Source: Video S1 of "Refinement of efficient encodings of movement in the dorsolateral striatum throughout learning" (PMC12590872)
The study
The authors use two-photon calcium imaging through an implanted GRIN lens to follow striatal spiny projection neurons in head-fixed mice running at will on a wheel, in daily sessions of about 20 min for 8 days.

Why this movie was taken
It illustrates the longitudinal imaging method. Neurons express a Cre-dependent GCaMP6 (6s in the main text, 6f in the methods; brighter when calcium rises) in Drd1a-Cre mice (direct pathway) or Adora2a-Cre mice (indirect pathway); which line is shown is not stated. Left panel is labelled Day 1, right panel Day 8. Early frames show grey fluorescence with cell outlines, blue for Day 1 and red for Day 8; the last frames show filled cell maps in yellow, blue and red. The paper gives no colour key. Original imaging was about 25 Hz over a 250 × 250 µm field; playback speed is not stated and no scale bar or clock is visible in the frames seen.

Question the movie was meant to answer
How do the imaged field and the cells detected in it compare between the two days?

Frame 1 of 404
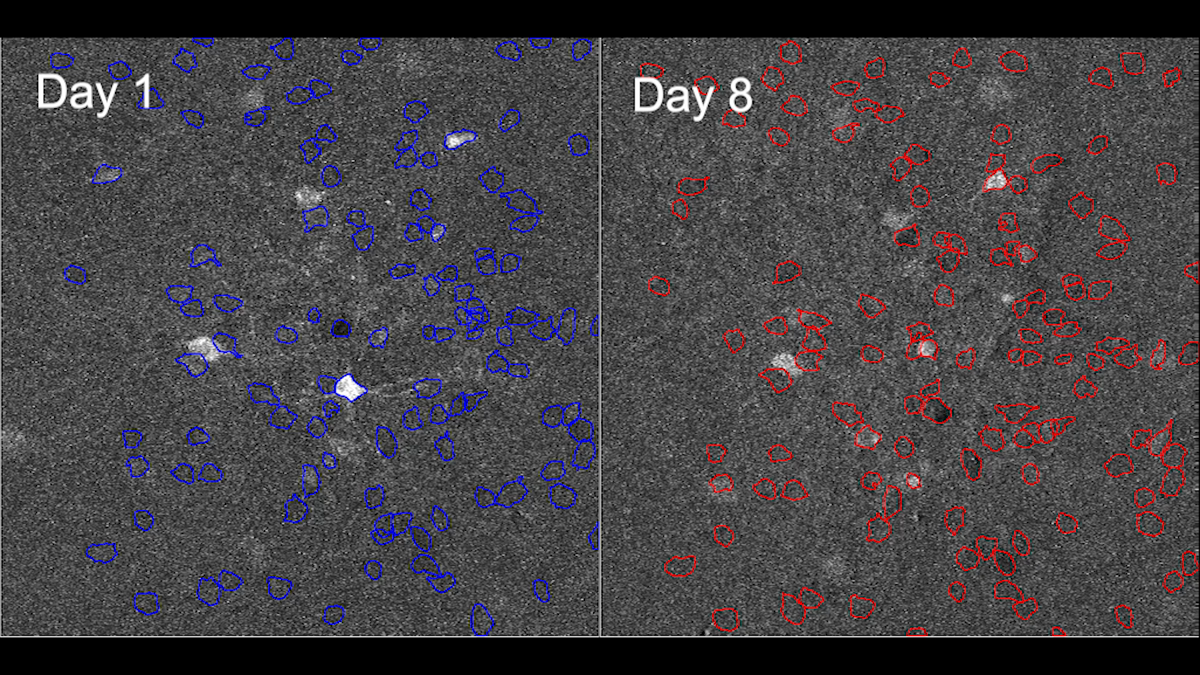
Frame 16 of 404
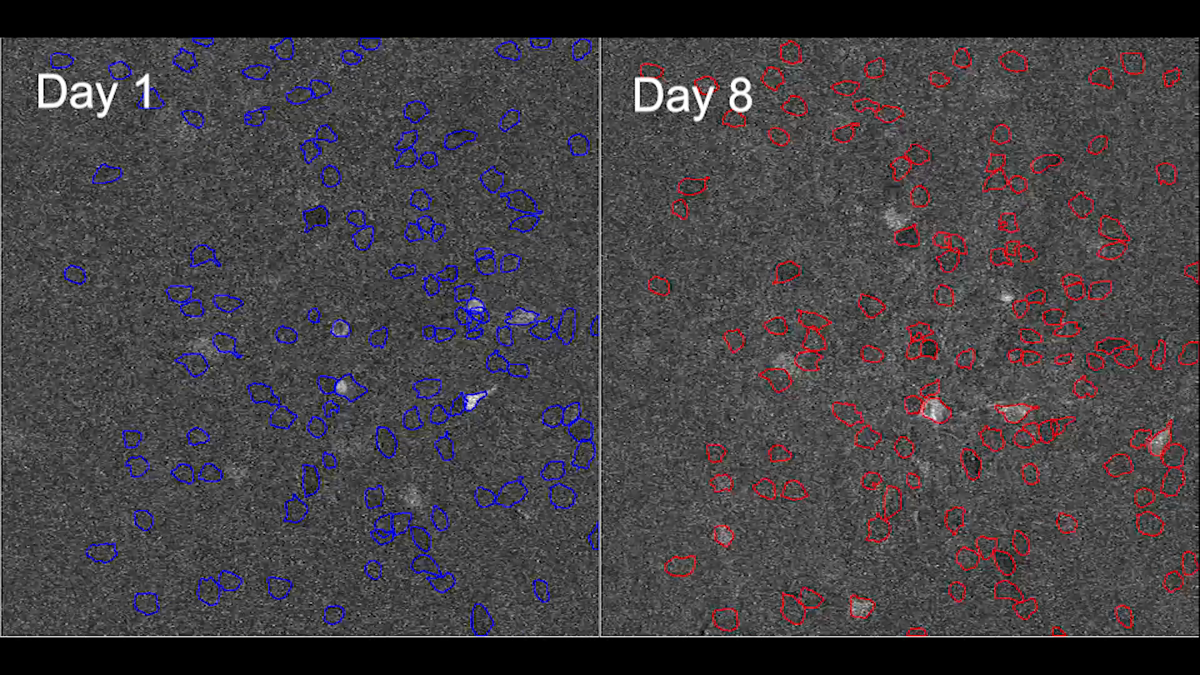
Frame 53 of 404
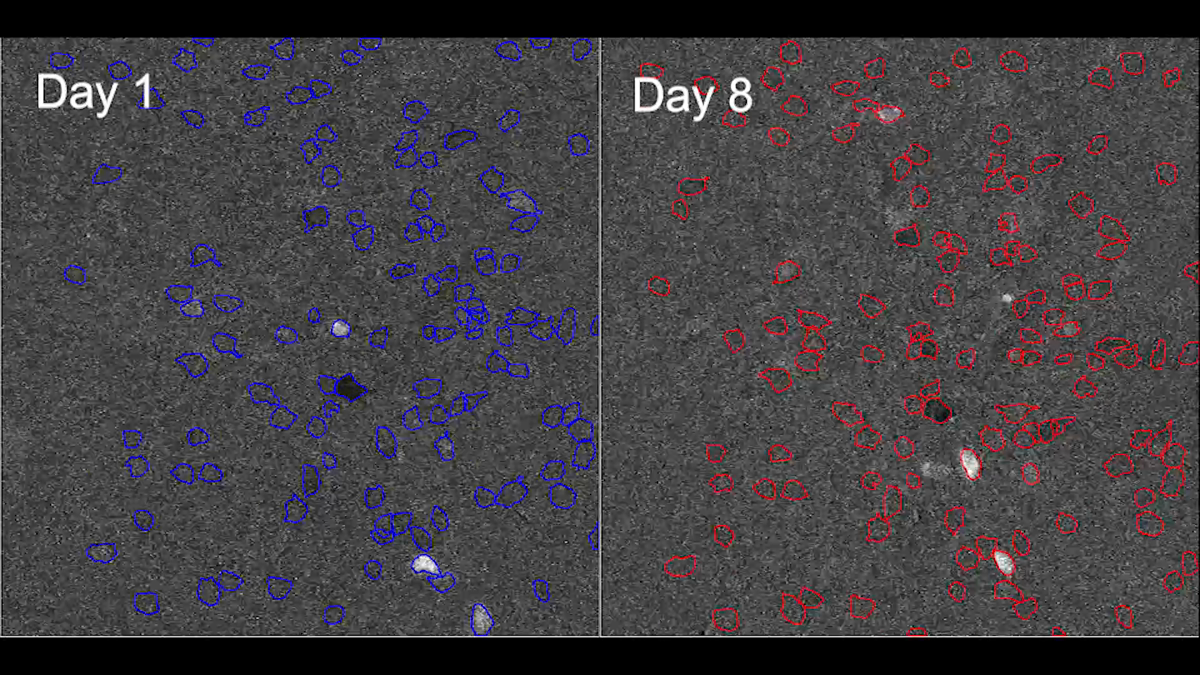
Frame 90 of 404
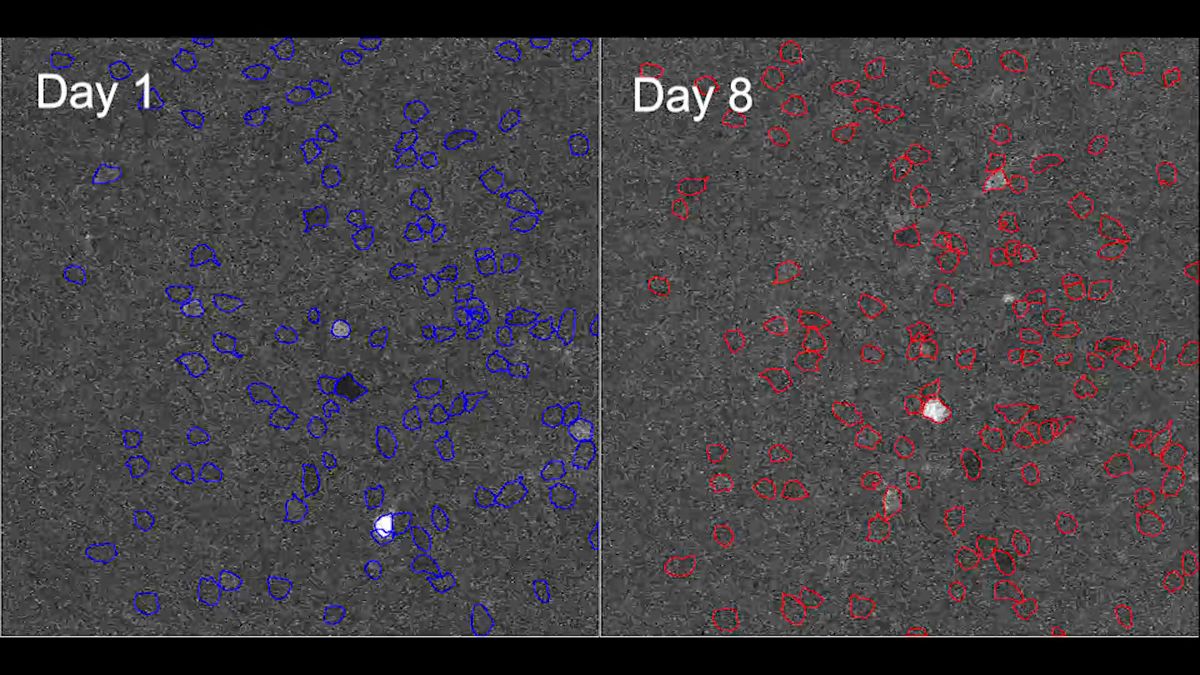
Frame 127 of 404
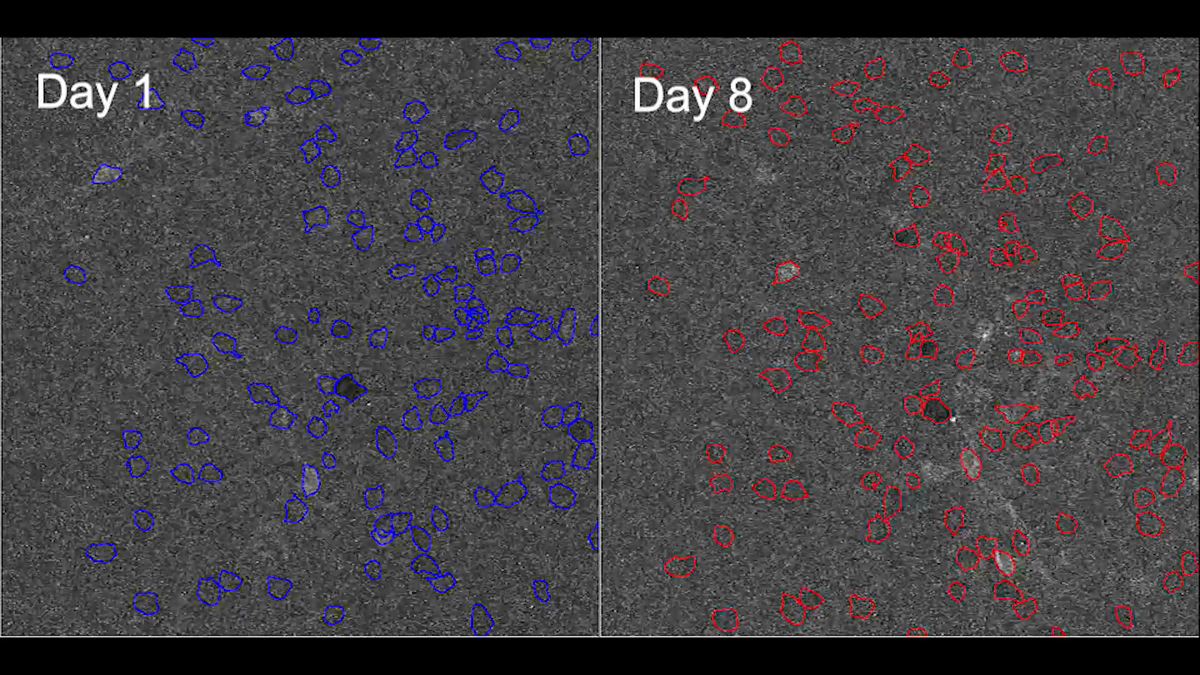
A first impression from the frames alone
A round compartment inside the central soma appears to fill late and empty late, as a nucleus would. Frames: as the first burst ends (16-17), the central outline is not evenly dim. A round patch in its left half stays bright while the rest is at or below background. In frame 109, with the soma and rightward branch bright, a small round area in the left part of the soma looks darker than its surround. Established: calcium enters and leaves the nucleus by diffusion through nuclear pores, so nuclear transients lag and outlast cytoplasmic ones; GCaMP can leak into the nucleus, particularly in strongly expressing cells. Inference: if the round patch is the nucleus, much of this cell's 'somatic' signal is nuclear. That would explain two puzzles in the notes, the dendrite-first order and the slow somatic tail, without local dendritic spikes. The patch is near the resolution limit and touches the left neighbour, so confidence is moderate to low.

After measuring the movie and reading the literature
A neuron's nucleus appears to follow calcium late
In one mouse striatal neuron, a round spot inside the cell body, probably but not provably the nucleus, lagged the surrounding cytoplasm in all three recorded calcium bursts.

No nuclear stain or nucleus-free sensor exists for this movie, so the identity of the structure is inferred, and the corresponding Day 8 view of the same cell failed the strict repeat test. What is seen is nevertheless clear.

In the large central Day 1 neuron, a smooth-edged oval covering about a quarter of the visible soma is dark while the rest of the soma and its branches light up, evens out mid-burst, and stays bright as the rest goes dark. It decays late in 3 of 3 bursts and rises late in 2 of 2 with a visible onset; in the third burst half-rise is 3.3 frames late and half-decay 4.4. Three separate cytoplasm areas share one time course. A leaky-filter copy of the cytoplasm, tuned on the first two bursts, predicts the oval in the third with R2 0.965, against 0.639 unfiltered.

The left neighbour flashes about fifteen times with almost no echo in the oval, and falls within a frame or two, which excludes bleed-through and video compression. Saturation would not delay the rise.

Across all 42 outlined cells with enough signal, 2 pass the same held-out test in both halves of the movie and none do when time is reversed. So the effect is real where it occurs, but not general here. The second passing cell, on Day 8, decays late in 3 of 3 events but rises only 0-1 frame late. Another Day 1 cell shows the pattern by eye and by timing but passes one split of two. In the central cell's Day 8 view, late brief events barely reach the oval while earlier ones of similar width do, which a fixed filter does not explain.

The nucleus remains the best explanation for the Day 1 cell (about 0.85). Whether the delay is calcium entry, buffering or slow indicator is untested; one uncaging study saw no delay at the nuclear envelope (PMC1950097).

The wider claim fails. Cytoplasm without the oval still rises after the branch and decays well after it in both bursts with onsets; including the oval shifts whole-cell half-decay about one frame and lengthens the faint tail 2.5-4 frames.

The paper's text, Figures 1-4 and supplementary figures S2, S3, S6 and S9 do not report this. In kind it is known: nucleus-filled GCaMP6 cells decay slowly, and indicators respond faster in cytoplasm (PMC4846379; also PMC9699699). What is left is a within-cell, burst-by-burst example from a running mouse's striatum, and a caution that some whole-cell traces mix two clocks.

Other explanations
Left neighbour bleeding in (0.01): about 15 brief transients; correlation with patch at most 0.07; mean patch change at quiet neighbour spikes about +4 grey levels.

Another neuron above or below (0.04): would have to fire only with this cell, follow its filtered trace, never alone in 246 frames, and hide this cell's early signal; not seen. Only 3 bursts limit this test.

Codec persistence or display scaling (0.01): the adjacent cell falls to about a third in one frame, the patch is late on the rise too, and the same pipeline finds no strong lag in most of 42 cells. Per-pixel z-scoring cannot shift time.

Indicator saturation in the patch (0.02): makes rises early and falls late; here the rise is late in 2 of 2.

Another slow compartment, such as an organelle-rich zone or ER (0.07): not excluded without a marker.

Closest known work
Nearest: PMC4846379 (Dana 2016; opened by passages). It states that GCaMP6 nuclear-filled cells have slower decay times (citing Tian 2009 and Chen 2013, which I did not open) and that indicator responses are larger and faster in cytoplasm than in nucleus (unpublished data). Same phenomenon. What is left as new: a within-cell, burst-by-burst comparison in one striatal neuron of a running mouse.

PMC9699699 (GCaMP-X 2022; opened by passages): nucleus-filled GCaMP6m cortical neurons in vivo have wider transients and slower on/off rates; filling grows over weeks after AAV. Same direction; attributed to toxicity and compared between cells.

PMC1950097 (Eder and Bading 2007; opened by passages): uncaging in hippocampal neurons found no measurable delay at the nuclear envelope. Same compartments, contrary result, so indicator or buffering may contribute here.

PMC2262942 (opened): no match for 'nucle'. Nine searches found no in vivo within-cell nuclear/cytoplasm comparison in striatum; title-and-abstract search only.

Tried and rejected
Rejected: neighbour bleed-through, codec persistence, saturation. Rejected: nuclear origin of the dendrite-first order. Rejected: generality, 2 of 42 cells pass the strict screen. Demoted: the Day 8 repeat of the same cell; fixed filter R2 0.84 vs 0.74 unfiltered for a hand-placed patch, held-out gain only 0.04. First-pass automatic late patches on large cells gave weak lag in all because they pick the latest pixels, so only held-out gains with a time-reversed control were counted. For cell (457,138) one of two splits gave zero gain. A mono-exponential fit to the branch decay failed in two of three events and was not used. Frames could not be converted to seconds.

